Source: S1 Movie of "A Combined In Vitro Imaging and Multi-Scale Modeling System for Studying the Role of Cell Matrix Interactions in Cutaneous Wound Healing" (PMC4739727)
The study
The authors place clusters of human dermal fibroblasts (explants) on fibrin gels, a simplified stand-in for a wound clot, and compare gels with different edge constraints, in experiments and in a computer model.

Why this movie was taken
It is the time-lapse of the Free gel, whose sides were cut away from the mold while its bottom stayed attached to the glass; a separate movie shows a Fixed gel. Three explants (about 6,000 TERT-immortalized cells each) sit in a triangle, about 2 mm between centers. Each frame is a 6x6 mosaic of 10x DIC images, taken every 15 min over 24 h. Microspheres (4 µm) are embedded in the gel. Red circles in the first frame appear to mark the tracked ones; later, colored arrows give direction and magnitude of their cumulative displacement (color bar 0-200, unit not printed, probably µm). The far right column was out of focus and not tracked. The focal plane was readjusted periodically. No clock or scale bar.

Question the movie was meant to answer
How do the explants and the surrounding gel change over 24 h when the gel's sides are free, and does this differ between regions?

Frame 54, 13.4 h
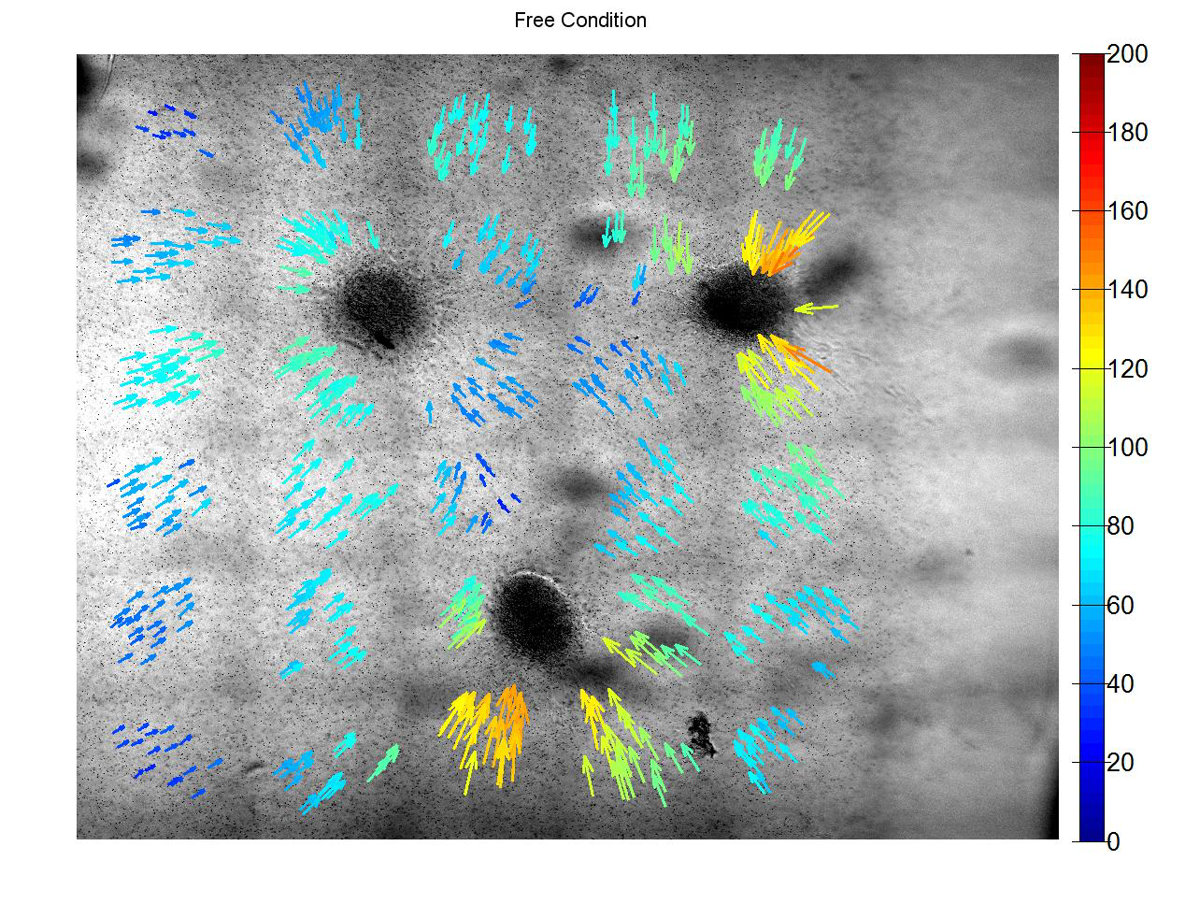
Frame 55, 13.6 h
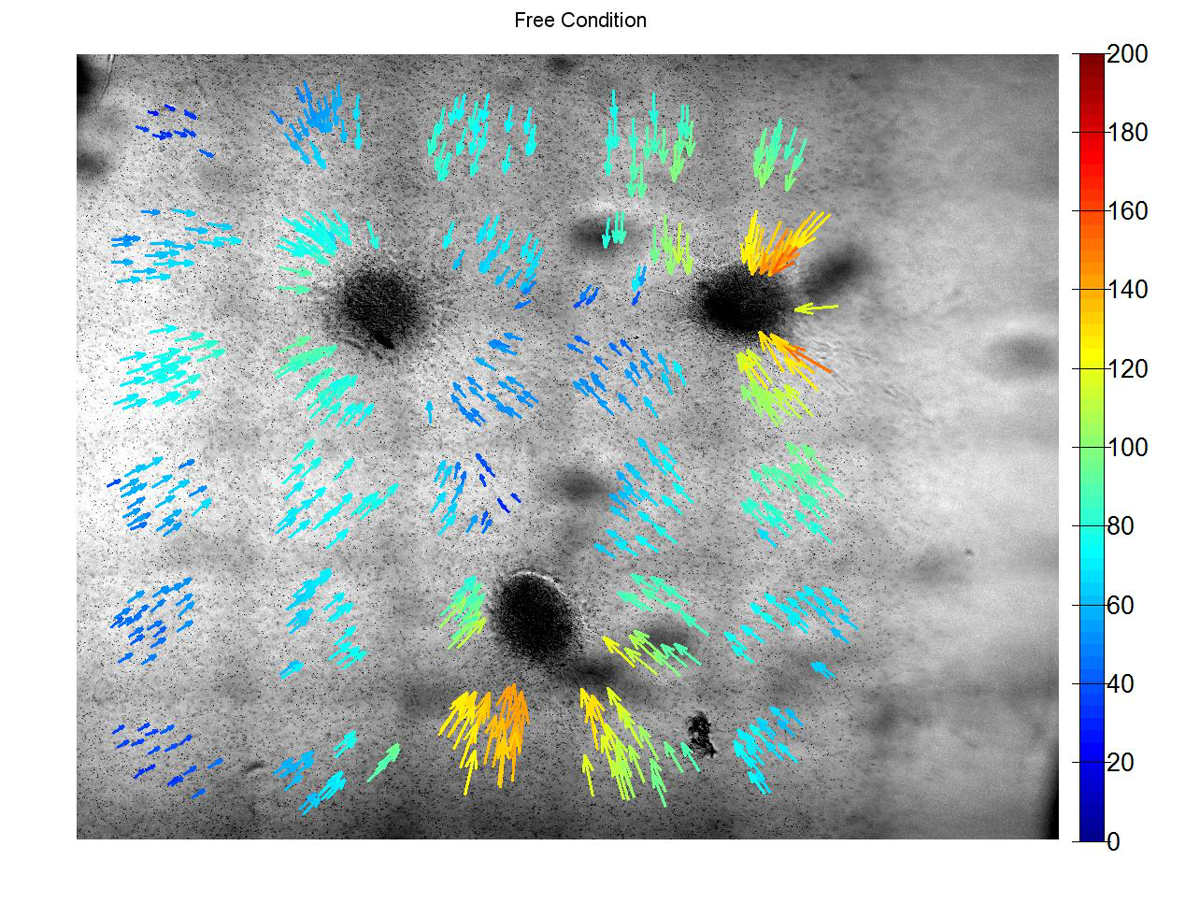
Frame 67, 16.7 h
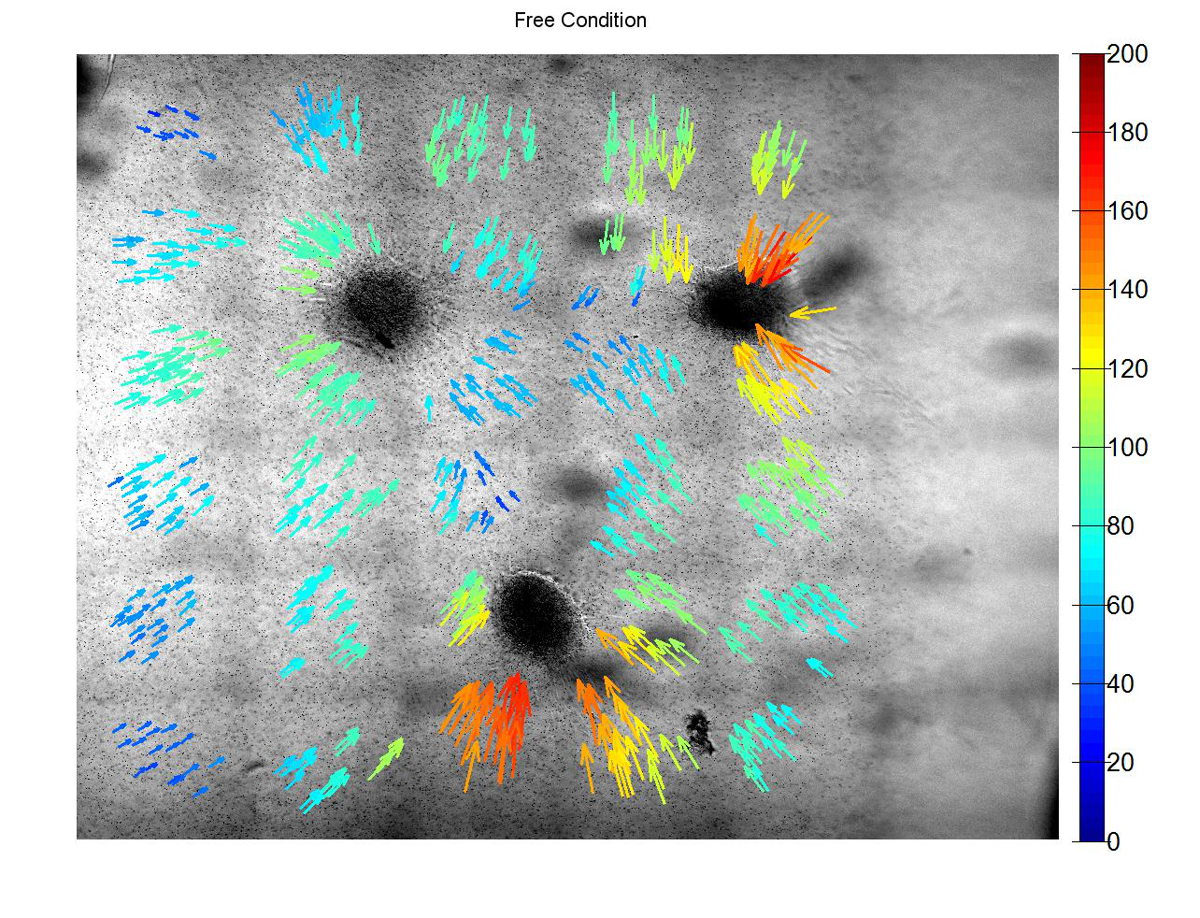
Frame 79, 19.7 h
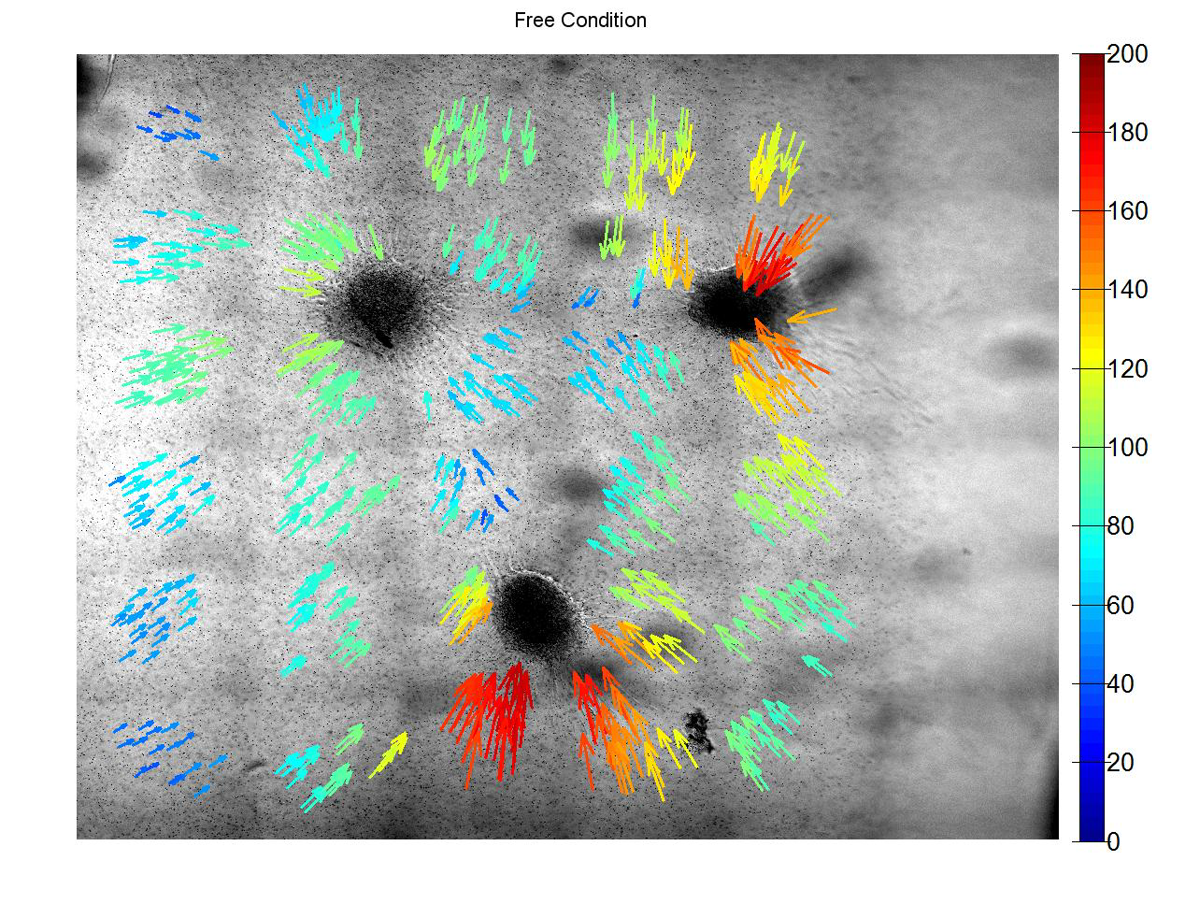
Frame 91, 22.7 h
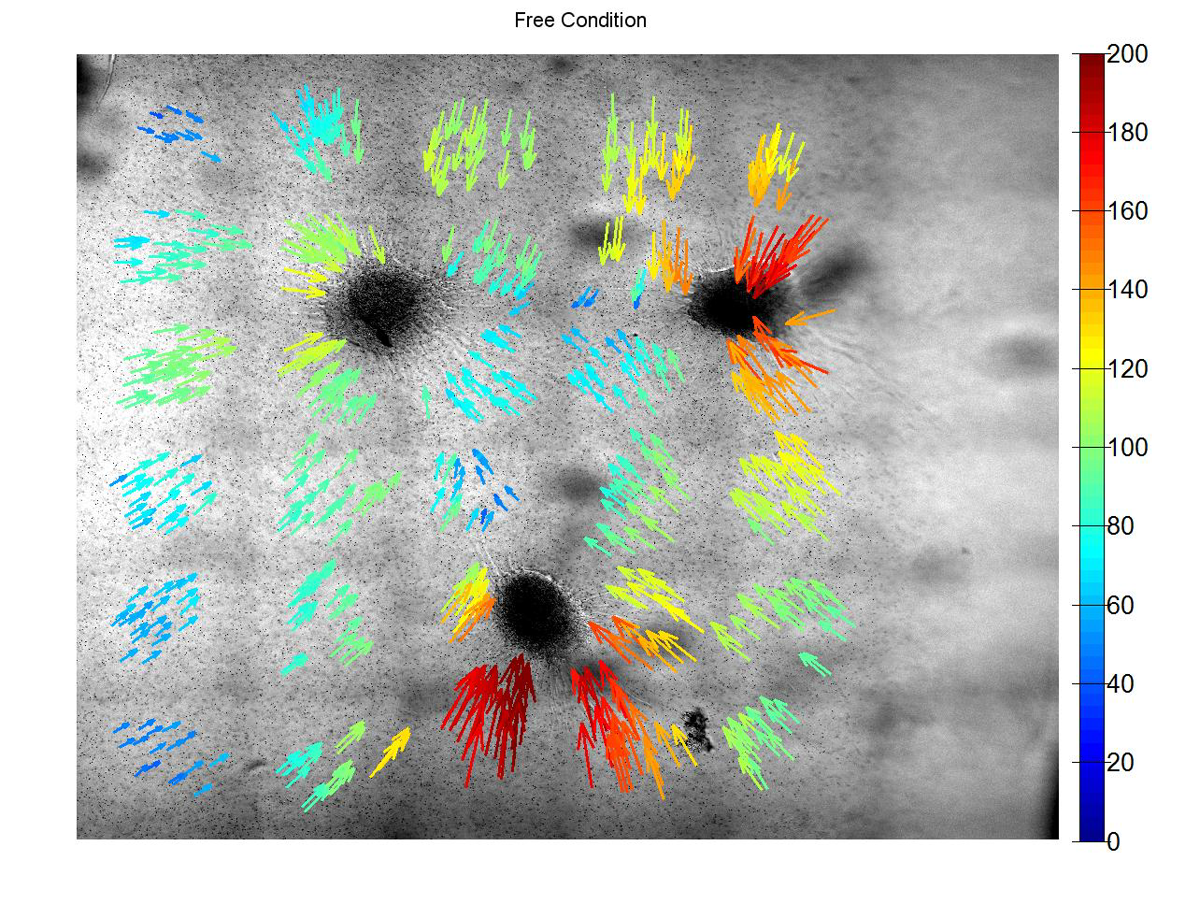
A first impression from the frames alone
Outer fibrin first stretches, then is towed, and late on the distant fibrin seems to catch up. Seen: near and far beads read about 60 and 37 at 4.0 h, 130-150 and 85-98 at 13.4 h, and 130-175 and 100-118 at 16.7 h. By 24 h near beads read about 141-187 while the far ones have risen further, to roughly 130-140 by the color scale. The near-far difference grows, levels off and then probably shrinks. Inference: the stretch between them is partly released although nothing recoils. Stiffening alone would slow both rows and would not readily reduce the difference. Progressive loss of hold on the glass, or slow viscous or plastic flow reaching the outer gel, fits better.

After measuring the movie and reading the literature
Outer clot gel stretches, then is towed
In one clot-like gel with its sides cut free, the gel above one of three cell clusters stretched for about 9-13 hours and then moved toward the cells with little further change in stretch; the proposed late release of that stretch was not found.

Basal slip and plastic release, which the claim needs, cannot be tested in this movie: no beads are identified at the glass and no force was removed.

Clusters of fibroblasts pull on the fibrin around them. The first reader proposed that above the upper-right cluster, in the gel with free sides, fibrin first stretches, is then towed, and late on partly relaxes as distant fibrin catches up.

I recovered each bead's displacement from its arrow's colour and position. Tile averages agree with the authors' 24 h table to about 3 µm.

The first two stages are seen. The near-far difference grows from 20 µm at 4 h to 31 µm at 8.6 h and 36 µm at 13.4 h, then stays at 35-40 µm while both rows travel about 40 µm further. The third stage is not found: from 13.4 to 24 h the change is 0.0 µm, within about 5 µm either way, and the published table gives 36.7 µm at 24 h. Bare gel texture shrinks in none of three position pairs. The far/near ratio does rise, from 65% to 79%; a constant difference on top of growing common motion gives that without any release.

The pattern is local. Of nine near-far tile pairs in this gel, one falls clearly (mostly within decoding error), four show no clear change and four keep stretching, most strongly beside the bottom cluster. In the fixed gel the same place levels off with all traces, but still rises with a strict trace filter that leaves four near beads. So I no longer claim a plateau for both gels. What does differ is late travel, about 40 µm in the free gel against about 12-13 µm in the fixed one.

The cause is inferred. The authors say the free gel partly came off the glass at its edge and built this into their model, whose end ratio for these two tiles, 0.80, matches the measured 0.79. The end state thus needs no plastic flow. Yet in the model movie the ratio hardly changes with time, so something in the real gel changes. Weaker hold on the glass, strain stiffening (known to flatten profiles in collagen, PMC7192581), or the pull of other clusters could each do it.

The paper gives tile time courses, end values and the free-fixed contrast; I found no near-far stretch over time. What remains is a modest, largely expected effect at one cluster in one gel. The late release should be dropped.

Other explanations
1. Progressive loss of basal hold (about 25% as cause of the rising ratio). For: reported peripheral detachment; ratio rises late in Free, not in Fixed, at this pair. In Free the ratio rises clearly in 4 of 7 filtered pairs. Against: it is unclear in 2 and falls in 1 (24-30); other outer tiles slow (tile 19 from 5.8 to 2.2 µm/h). No glass-level test exists.

2. Viscous or plastic flow releasing stretch (about 10%). For: fibrin deforms irreversibly under cells (PMC6472805); pair 28-29 falls from 16.1 to 11.1. Against: no fall at the claimed site; Table S1 gives 14.9 for 28-29 at 24 h, so most of that fall is within decoding error.

3. Strain stiffening (about 15%). Dismissed by the first reader, but in collagen it flattens displacement-distance curves (PMC7192581), so it can raise the ratio.

4. Artefact in the plateau itself (about 10%). Tiles are tracked separately, focus is re-set, near arrows overlap; tile errors are 2-3 µm.

5. Geometry: near-right beads move diagonally (about 125-140 degrees) and far ones at 100-110, so a vertical projection falls (-0.62 µm/h, -1.3 to 0.02); the aligned near-left beads show no fall.

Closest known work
Nearest: PMC4739727 (opened, source). Same movie, with the Free/Fixed contrast, tile time courses, detachment and end-state tile means. Left as new: only the time course of the near-far difference and ratio at a few tile pairs. 
PMC7192581 (opened, passages): spheroids in collagen; deformation grows monotonically and its distance curve flattens with stiffening; differs in collagen, embedded, no free sides. 
PMC6472805 (opened, passages): single cells in fibrin or collagen; displacement plateaus in hours with irreversible parts; differs in scale and in using lysis. 
PMC5635002, PMC11069407, PMC6478854: seen in search only, not opened.

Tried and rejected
Failed steps: sampling at fixed start points (arrow bases move with beads); a free-angle fit that mixed neighbouring arrows; a misaligned tile grid (corrected in 19); one texture patch, (720,600), lost lock.

Against my reading: the jump filter removes many traces (109 Free, 207 Fixed), leaving 4 near beads at the upper-right pair in each gel, and in Fixed it turns a plateau into a rise. Free pairs 24-30 (+25 unfiltered, +23 filtered), 13-14 (+5.1), 8-2 (+1.5) keep stretching; 23-29 is +3.8 unfiltered but -0.5 (-3.4 to 3.0) filtered; 28-29 falls 4.5 and 9-3 falls slightly after frame 67. Fixed pairs 23-29 (+21), 26-32 (+6.2) rise after frame 54, 27-28 by 1.5 and 24-30 is unclear (filtered). Fixed tile 8 jumps about 20 µm near frame 70 and was not used.

